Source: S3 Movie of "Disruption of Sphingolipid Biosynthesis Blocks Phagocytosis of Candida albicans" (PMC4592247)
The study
The authors alter sphingolipid synthesis in mouse phagocytes, with inhibitors or by CRISPR/Cas9 knockout, and test how the cells deal with the fungus Candida albicans. Sptlc2 is a subunit of serine palmitoyltransferase (SPT), the first enzyme of sphingolipid synthesis.

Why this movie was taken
It follows actin in living Sptlc2-knockout DC2.4 cells (a mouse dendritic cell line) incubated with the fungus; a companion movie shows control DC2.4 cells. The cells stably express LifeAct-mCherry, a reporter of filamentous actin, displayed in green. The C. albicans express blue fluorescent protein, displayed in red. Live spinning disk confocal imaging, 63x objective. Two panels, unlabelled: a greyscale transmitted-light view on top and the fluorescence view of the same field below. The paper's still images from this experiment are 30 s apart; the movie's own interval is not stated, and no clock or scale bar is visible in the first and last frames. The identification rests on caption and file order.

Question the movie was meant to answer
What do the cell's filamentous actin and surface do when the cell meets C. albicans?

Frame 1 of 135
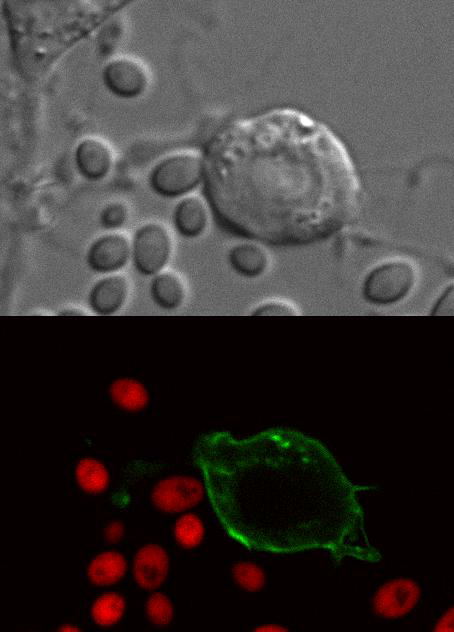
A dendritic cell lacking Sptlc2 sits against a group of *Candida albicans* yeast, and the question is whether it can turn contact into engulfment. In other phagocytes, receptors such as Dectin-1 bind β-glucan in the fungal wall and signal through Syk. Branched actin then pushes the membrane around the particle as a cup, which closes and sheds its actin. Sphingolipids help organise the plasma membrane where this happens. Without SPT the cell cannot make them from scratch, though it may salvage some from serum, so the knockout tests whether the surface can still support these steps.

For now the cell is rounded, and LifeAct marks a thin cortex around a dark interior containing the nucleus. Thin spikes and a short branched process on the side away from most of the yeast are probably filopodia or retraction fibres. Puncta under the cortex lie in a vesicle-rich region and may be endosomal actin or small ruffles. One large yeast touches or nearly touches the cell, yet the cortex there shows no cup or strong actin enrichment; a small ruffle-like fold lies just beside it. Faint LifeAct patches beyond that yeast could be thin, mostly out-of-plane extensions. The fungi are all oval yeast without hyphae, some with BFP-excluding vacuoles, and none is inside the cell in this plane.

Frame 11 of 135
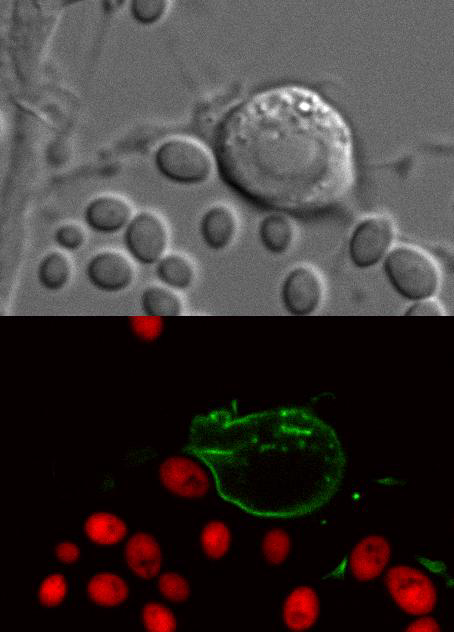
The knockout cell keeps remodelling its actin, but its contacts with yeast have not become engulfment. A small yeast came up against the cell early in the interval and then drifted off, so that contact was not secured. The large yeast turns and shifts but stays beside the cell. By the end the cortex facing it is concave and a pointed actin-lined edge reaches its near shoulder. This could be a very shallow, one-sided cup or simply a fold bordering the yeast, since LifeAct does not build up around the fungus.

The fold above that yeast is active: a second actin line inside the cortex appears and fades, then a short bright bar forms at the corner, with small loops and a spike above. These are probably ruffles folding over, and they enclose no yeast. The vesicle-region puncta now include short streaks. On the opposite side the branched process has withdrawn, leaving LifeAct pieces near other yeast. A strand in transmitted light there favours retraction fibres over exploratory filopodia.

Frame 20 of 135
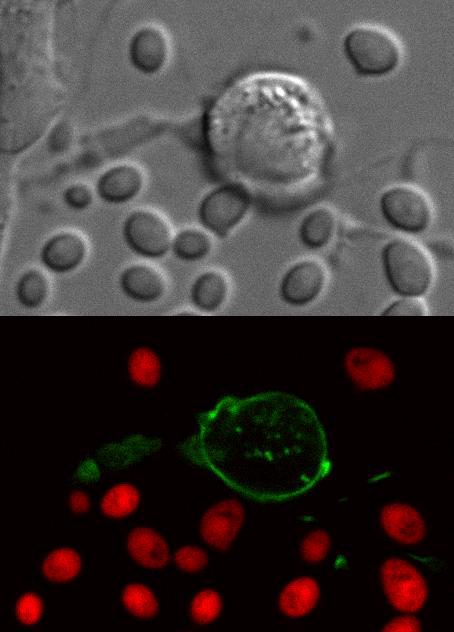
The knockout cell pulls its surface in and rounds up, while the large yeast slips along its flank instead of being taken in. As the yeast rolls from the shoulder toward the cell's underside, the concave cortex straightens and then bulges outward. That weakens the shallow-cup reading: the membrane bordered the yeast but did not hold it. In transmitted light the yeast now overlaps the cell margin, but no LifeAct rim surrounds it, so the two may overlap at different depths. Its tapered outer end could be an early bud or germ tube, or just a tilted yeast.

The neighbouring fold collapses into a short, ruffled stretch of cortex. A thin process now links this corner to the distant LifeAct patches, supporting the earlier out-of-plane extension. Retraction of the body, probably by actomyosin, may have left it as an adherent tail, though a focus shift could contribute to its brightening. The internal puncta have spread more centrally, and a small actin focus appears on the opposite cortex, away from any yeast.

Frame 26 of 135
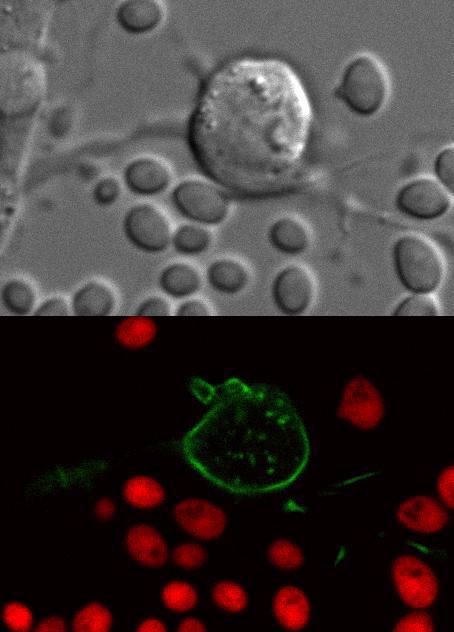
The knockout cell keeps spending actin on surface folds that capture nothing, and its one brief response near the large yeast comes to nothing. Early in the interval a small LifeAct flare lifts from the cortex facing that yeast, then smooths away by the next frame. It may be an aborted cup or an ordinary ruffle. The yeast keeps turning and ends lengthwise beside the cell, with no actin rim around it.

The tail side is being dismantled. Its base swells into an actin-lined lobe, then merges into a smooth, pointed cortex, while the distant patches lose LifeAct. A thin strand persists in transmitted light, which fits an adherent tail shedding its F-actin, though some may leave the focal plane.

The upper fold meanwhile grows into two actin-outlined loops with empty interiors, probably folded ruffles or blebs already re-coated with cortex. On the opposite side, the earlier actin focus briefly becomes a tiny ring-shaped protrusion and disappears. Puncta persist through the interior, with a short-lived curl that could be actin on a macropinosome.

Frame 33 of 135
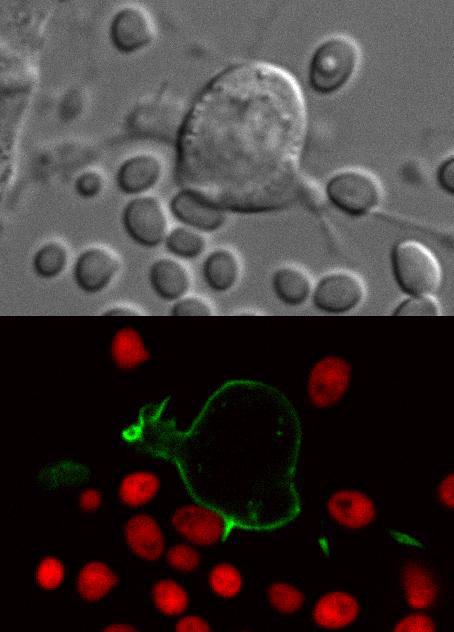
The knockout cell stops rounding and pushes outward again, but in several directions rather than around one fungus. On the tail side, an actin-lined lobe swells out, thins, then becomes an arm tipped with a bright ring and spikes, probably a ruffle. This side was therefore not simply being dismantled, as I suggested. The underside then advances quickly, first as pointed processes near the remaining strands, perhaps re-spreading along retraction fibres, then as a broad lobe.

That advance meets the same large yeast that has stayed beside the cell since the start, now lodged at the edge of the cluster. LifeAct flares beside it, then condenses into a short wedge on one flank. This is the best candidate yet for a contact-driven response, perhaps a one-sided cup, but a simultaneous flare away from that yeast also fits general ruffling. Another yeast nears or touches the opposite flank and moves off without actin enrichment.

Meanwhile the upper loops collapse into smooth cortex. Most puncta disappear, through disassembly or a shift in focal plane.

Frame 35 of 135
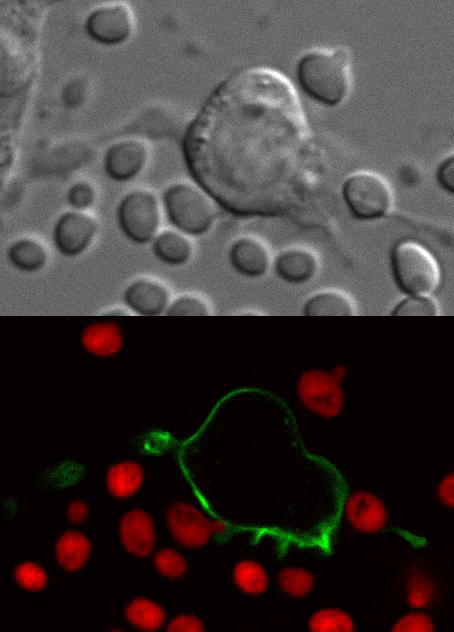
The knockout cell now concentrates its protrusion on one side. The underside and the flank toward the tethered strands push out as a ruffled lobe, visible in transmitted light as a thin, granular apron, while the opposite arm shrinks to a small actin ring on a narrow neck. This looks like the start of front-rear polarity, probably driven by Rac and Arp2/3. As the lobe advances, the nearer isolated LifeAct piece disappears, perhaps absorbed, which supports re-spreading along retraction fibres.

The wedge beside the cluster-edge yeast broadens into a sheet-like ruffle along the underside, then breaks into spikes with the strongest actin at the far corner. That weakens the one-sided-cup reading. The yeast keeps only faint LifeAct beside a small nub pointing at the cell. Similar nubs on other yeast are probably buds or early germ tubes turning into view.

The advancing flank also reaches a new yeast, but its cortex there stays thin, with no arms around the fungus.

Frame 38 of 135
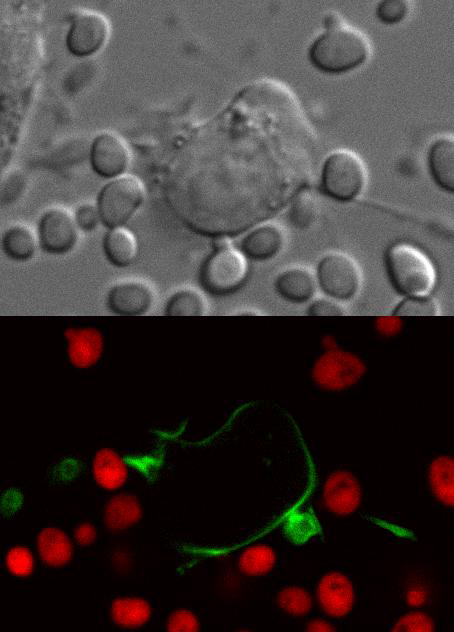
The knockout cell appears to reverse its polarity, so the front I inferred at the lobe was short-lived. That lobe folds into spiky loops and then a compact, actin-rich knob. Meanwhile a spike on the opposite flank grows into a bright wedge, and a thin, granular apron spreads there in transmitted light. LifeAct disappears from much of that flank in this plane, probably because the cortex thins or spreads out of focus. The knob may be a collapsing ruffle, with actomyosin drawing in the new rear.

The wedge reaches a yeast but ends at its near side, with no arms around it. Because it began as a spike before contact, exploratory protrusion fits at least as well as a phagocytic cup.

The cluster-edge yeast swings up out of the confocal plane, pivoting around its nub, which stays near the cell margin. That suggests adhesion there. In other work Dectin-1 binds β-glucan exposed at bud scars, but the receptor here is unknown. Small LifeAct patches appear near the nub without developing into a cup.

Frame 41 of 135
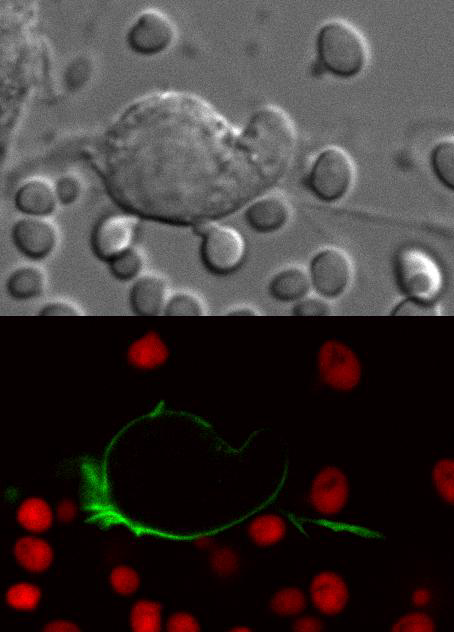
The polarity reversal holds for now: the knockout cell builds a broad front on the new flank and shifts its body that way. F-actin that had been missing there in this plane returns as a tall ruffled sheet along almost the whole flank, probably through renewed branched-actin assembly. Meanwhile the knob at the opposite corner shrinks and vanishes, leaving an actin-bearing strand near its former base, which supports a retracting rear with retraction fibres. The upper lobe now looks pinched off from the body by a notch, with a thin cortex.

The front does not last. It splits, its upper part collapses to a small spike, and the remainder narrows and folds into spiky ridges at the lower corner. A tilted yeast briefly overlaps this sheet, faint BFP showing through LifeAct, but ends up beneath the cell margin without an actin rim. The sheet spans far more than one contact, which favours ruffling over a cup. The nubbed yeast stays at the margin, consistent with adhesion without engulfment.

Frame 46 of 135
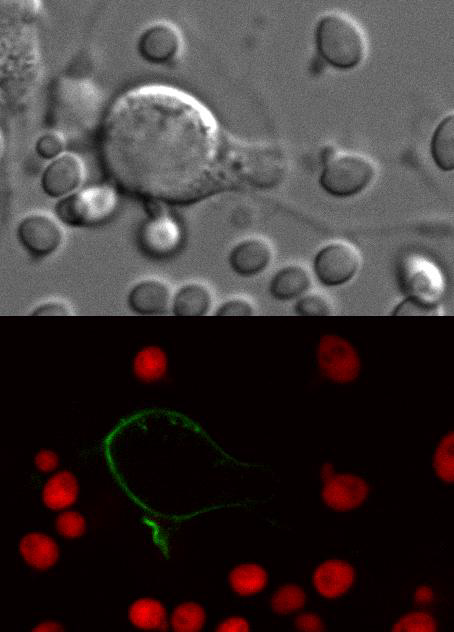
The knockout cell's new front fails within a few frames, and its surface then answers near the one yeast that has stayed attached. The broad ruffle shrinks to a LifeAct ring just outside the cortex, then a short bar, then haze. In transmitted light the apron reaches toward the neighbouring cell, then becomes a blurred mass, so the protrusion probably lifts out of plane as well as disassembling. Some of it could belong to that neighbour.

Behind it, the notched lobe is drawn into a narrow tail with almost no LifeAct, and the adjoining strand fades, which fits continued pulling against a poorly supported rear. Puncta return beneath the upper cortex.

A yeast beneath the tail drifts away, while the nubbed yeast stays put, strengthening the case for adhesion. In the last frame a kinked LifeAct flare appears along its nub and over its near side. This is the best-localised candidate response so far, but it forms no cup. A different large yeast, near the tail, turns to show a BFP-containing nub, a bud or early germ tube.

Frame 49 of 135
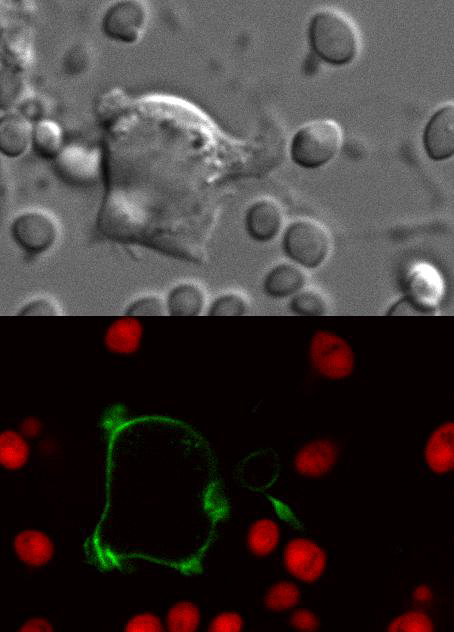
The knockout cell turns its flare at the nubbed yeast into a full protrusion, the strongest sign so far that an attached fungus has been covered. Within one frame the underside pushes out a broad lobe with LifeAct along its front edge and corners. The lobe then fills out and merges with the body, giving the cell a boxy outline. Transmitted light now places the bright, out-of-focus yeast inside that outline, and it has stayed attached throughout.

This may be uptake, or a lamella passing under a yeast held on the upper surface. The plane shows neither BFP nor a LifeAct ring inside the lobe, so it cannot show whether a cup has closed. Strong actin at the far corners suggests that spreading and ruffling contribute.

Ruffling also resumes at the upper corner away from this yeast. The tail regains LifeAct as a faint loop and a spindle on its strand, while an actin-rich fold forms on the body beside it. The tail was therefore not permanently actin-poor. Another yeast lies against the opposite flank without local enrichment.

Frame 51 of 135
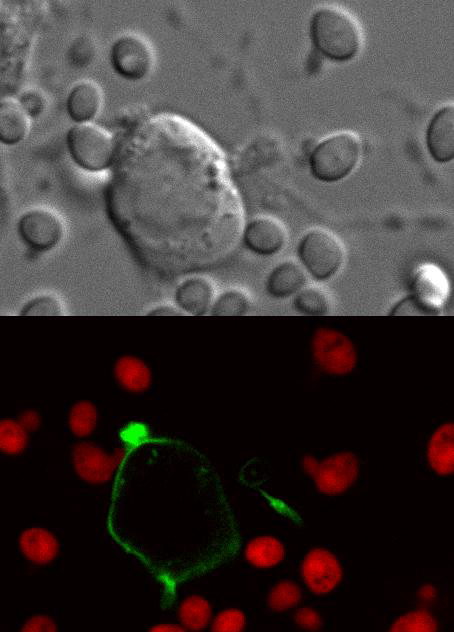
The knockout cell withdraws its lobe from the nubbed yeast without taking it in. The boxy lobe collapses as its actin-rich corners fold to a spike and then smooth cortex. The bright, out-of-focus yeast shifts by about one yeast length, from inside the outline to just outside it, beneath a neighbouring yeast and still against the cell margin. That makes uptake unlikely: the yeast was probably lying over or under a lamella. Its place at the margin suggests that it may still be bound, though its identity is less certain where it passes the neighbour.

The body rounds and bulges toward the opposite, lower flank, where the earlier fold disappears and the cortex becomes hazy, probably sloping through the plane. It meets a yeast there without a distinct cup. A thin underside process reaches a cluster yeast, then thickens into a short fork beside it; this may be contact-driven or exploratory.

LifeAct condenses strongly into a knob at the upper corner as a yeast settles just below, its BFP-containing nub reaching the knob's base. The knob grows from an existing ruffle and does not wrap the yeast, favouring ruffle collapse, though contact could have strengthened it. The tail loop shrinks, while its strand keeps F-actin.

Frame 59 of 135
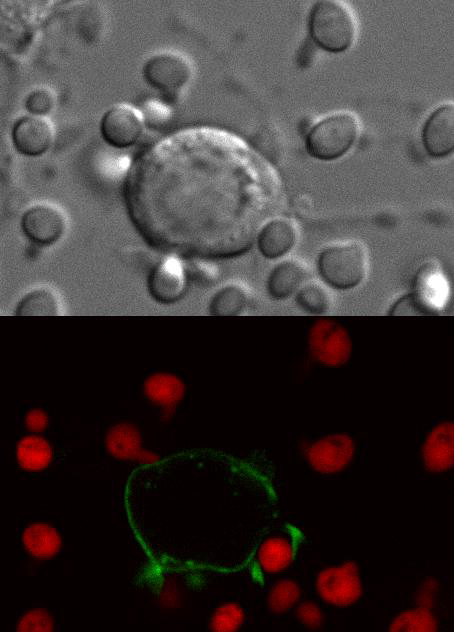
The knockout cell spends another burst of protrusion, then rounds up with its most cup-like arrangement yet around one yeast. The upper knob melts into thin cortex, which supports a collapsing ruffle. LifeAct then flares beyond the underside as a folded, spiky sheet that spreads between yeasts as a granular apron. The tail loop swells into a second sheet. Both shrink as the body shifts toward the tail side; frame-wide dimming suggests a focus change contributes.

The yeast on that side has stayed close throughout and now sits in a concave flank, with separate LifeAct wedges on its near-lower and far-upper sides. These could be arms of a partial phagocytic cup, but the far wedge may be a remnant of the tail sheet, and no continuous rim closes.

At the opposite corner, a yeast remains attached by its BFP-containing nub as the cell moves, without an actin cup. The underside yeast tilts or lifts out of the confocal plane beside a diffuse actin patch, so binding again outlasts visible protrusion.

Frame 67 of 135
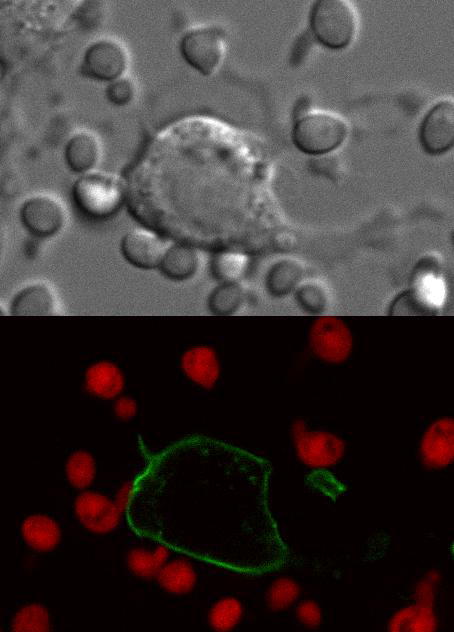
The knockout cell loses its cup-like hold on the tail-side yeast, then folds an actin sheet around another fungus and fails to keep it. The tail-side yeast quickly slips from the concave flank to the underside as the far wedge extends into a bright process, then a folded tail sheet. I therefore now read the wedges as ruffles bordering the yeast, not arms of a cup. The tail sheet shrinks, flares again and leaves haze.

At the opposite lower corner a stronger candidate forms. A sheet folds into a LifeAct loop that for about two frames outlines a yeast lying mostly out of the confocal plane, with faint BFP inside the loop and the yeast's nub at its edge. The sheet then collapses and that yeast comes into focus outside the cell, so this was either a cup that did not close or a ruffle folding past a tilted yeast. Beside it, a compact LifeAct focus persists for about six frames on the cortex touching a neighbouring yeast, then fades, perhaps a stalled phagocytic attempt, though it could be an adhesion site or ruffle base.

The yeast held by its nub swings down the flank but stays attached; cortical LifeAct finally strengthens near that contact, with a spike above. An isolated actin fold near a yeast beyond the opposite flank may be an out-of-plane lamella. Nubs on several yeast look tubular, suggesting early germ tubes, though buds remain possible.

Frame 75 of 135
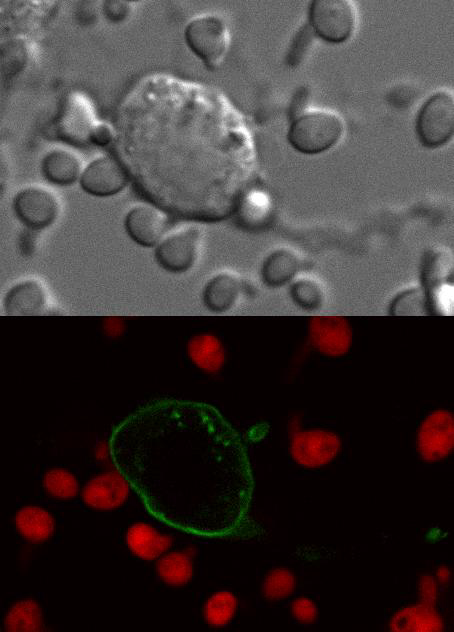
The knockout cell pulls itself back into a smooth oval, and the yeast stuck to it travel along without being enclosed. Beside the nub contact, the spike folds into a ruffle. A round lobe then swells from that flank, with an older actin line still across its base, as in a bleb. It holds no BFP and merges into plain cortex, so pressure-driven blebbing fits better than a cup.

Two overlapping yeasts there come apart in transmitted light. The in-plane one seems to keep its tube against the cortex: the BFP-containing tube shortens to a small spot at the same place, probably because it tilts until seen nearly end-on. The out-of-focus one lies just behind that spot, so it could share the contact or merely overlap it. Another out-of-focus yeast moves from the underside to the tail base, where LifeAct is only hazy.

The concave tail flank rounds out, probably under actomyosin tension. The upper corner sends a process toward a yeast, but it shrinks to an actin-rich oval short of it. LifeAct flares briefly along the distant strand, and the upper puncta brighten, perhaps endosomal actin.

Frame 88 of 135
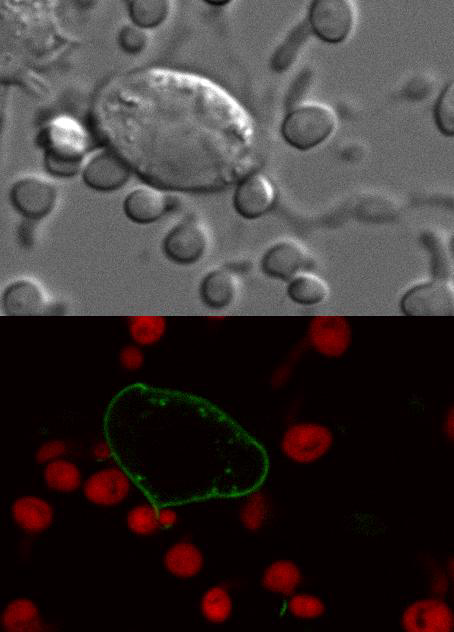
The knockout cell now reaches out to a budding yeast and appears to reel it in, its clearest purposeful contact so far. A small LifeAct focus on the underside sprouts a spike, which lengthens until its tip meets the yeast where its bud joins. Late in the interval that yeast jumps toward the cell within one frame, by about a third of its own diameter, while its neighbour does not follow, and the process shortens into a pointed corner of cortex. Filopodia of macrophages have been reported to pull targets toward the cell body (PMC3791455), so adhesion and traction probably still work here, though general movement of the cell could have towed the yeast. In the last two frames LifeAct slips between mother and bud and a faint patch appears on the bud's far side, perhaps the start of a cup.

On the upper flank, the actin-rich oval inflates into a hollow ring, then joins the cortex as a smooth, granule-poor bulge containing no BFP. I therefore think it was the tip of a bleb or lamella rather than a shrinking process. The body elongates that way. The tail-base yeast comes into focus against the cortex without lasting actin enrichment, and the tube tip at the opposite margin persists.

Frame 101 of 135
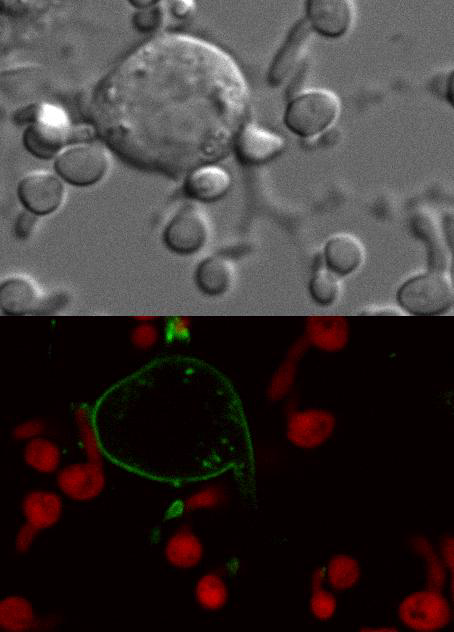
The knockout cell curls actin most of the way round the yeast's bud, its most cup-like response so far to a fungus in focus, but the cup slips off instead of closing. From the pointed corner, LifeAct runs between mother and bud and hooks under the bud's far side while the cortex lies against its near side. Together they border about 55–75% of its outline in this plane for six frames. The yeast then turns, its bud swinging over the mother; the hook shrinks and the corner stretches into a narrow tether. By the end the tether has broken in this plane, leaving a LifeAct piece beside the yeast and a small cortical focus. The yeast still borders the cell, so adhesion may persist, but the capture stalls.

The body shifts toward its upper side, probably by contraction, while the other corner trails a hazy sheet with strands beneath. The top peaks toward another yeast, and bright LifeAct rings, then nearly surrounds, a small BFP-bearing part of it, probably a bud or tube tip. Two short stalks briefly join this actin to the cell. They part and the top rounds off, leaving the patch with the fungus. This may be another failed wrap, though the edge of the field cuts it off and a neighbour's actin is possible.

A thin process curls around the tube tip at the opposite flank, then breaks into fragments. A BFP-filled tube from the in-plane yeast now lies along the cortex there, so that tip was probably its germ tube seen end-on.

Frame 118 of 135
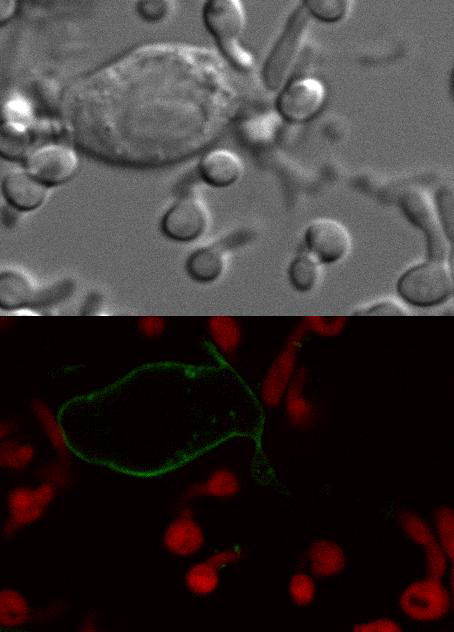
The knockout cell abandons its capture attempt and stretches between two groups of fungi instead. The severed tether brightens briefly beside the underside yeast, thins and disappears as a small spike appears on the nearby cortex; it was withdrawn or disassembled without bringing its yeast along. The yeast now lies clear of the cell, so the adhesion did not hold.

The body, rounded at first, elongates. As its nucleus comes into view as a flattened oval, the cell is probably spreading, though focus may contribute. One end pushes out with the germ-tube yeast moving ahead of it. For about eight frames a thin LifeAct line lies along the tube's outer side, opposite the cortex, the closest approach to wrapping this tube, but it is lost without closing.

At the other end, a thin, granule-poor lobe extends. The separate upper LifeAct patch approaches with a germinating yeast and now appears continuous with the cell's shoulder; it was therefore probably this cell's own ruffle. It borders the yeast without enclosing it. The tail shrinks to a narrow neck and loop.

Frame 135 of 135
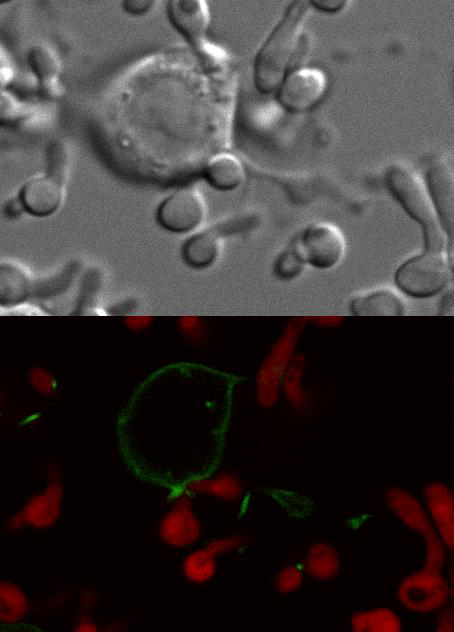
The knockout cell ends by rounding up again, its actin gathered at fungal contacts but still enclosing no fungus in this plane. It first draws away from the germ-tube yeast, leaving a narrowing arm. The arm's LifeAct outline disappears as the nucleus rounds, while a blurred process persists in transmitted light, so the arm probably retracts partly out of plane. LifeAct fragments left beside that yeast suggest that adhesion resists contraction.

The body shifts back to the underside yeasts, whose tubes now point at it. A bright LifeAct knob appears there, fades, then returns as a spiky focus where the tubes meet the cortex, a plausible local response to contact. The tail loop briefly borders one yeast on its far side while cortex lies on the other, but it separates and leaves fragments, so this was not a closing cup.

At the upper shoulder, transmitted light shows the germinating yeast's tube reaching over the cell, its tip inside the outline among the granules. The confocal plane shows no BFP or actin ring there, only thin cortex, so the tube may lie above the cell, indent it or be partly taken up out of plane. A spike from the same corner reaches toward a second germ tube.

Across the movie, actin assembly and probably adhesion persist; complete engulfment is what remains unseen. One cell cannot show that lost SPT is the cause.

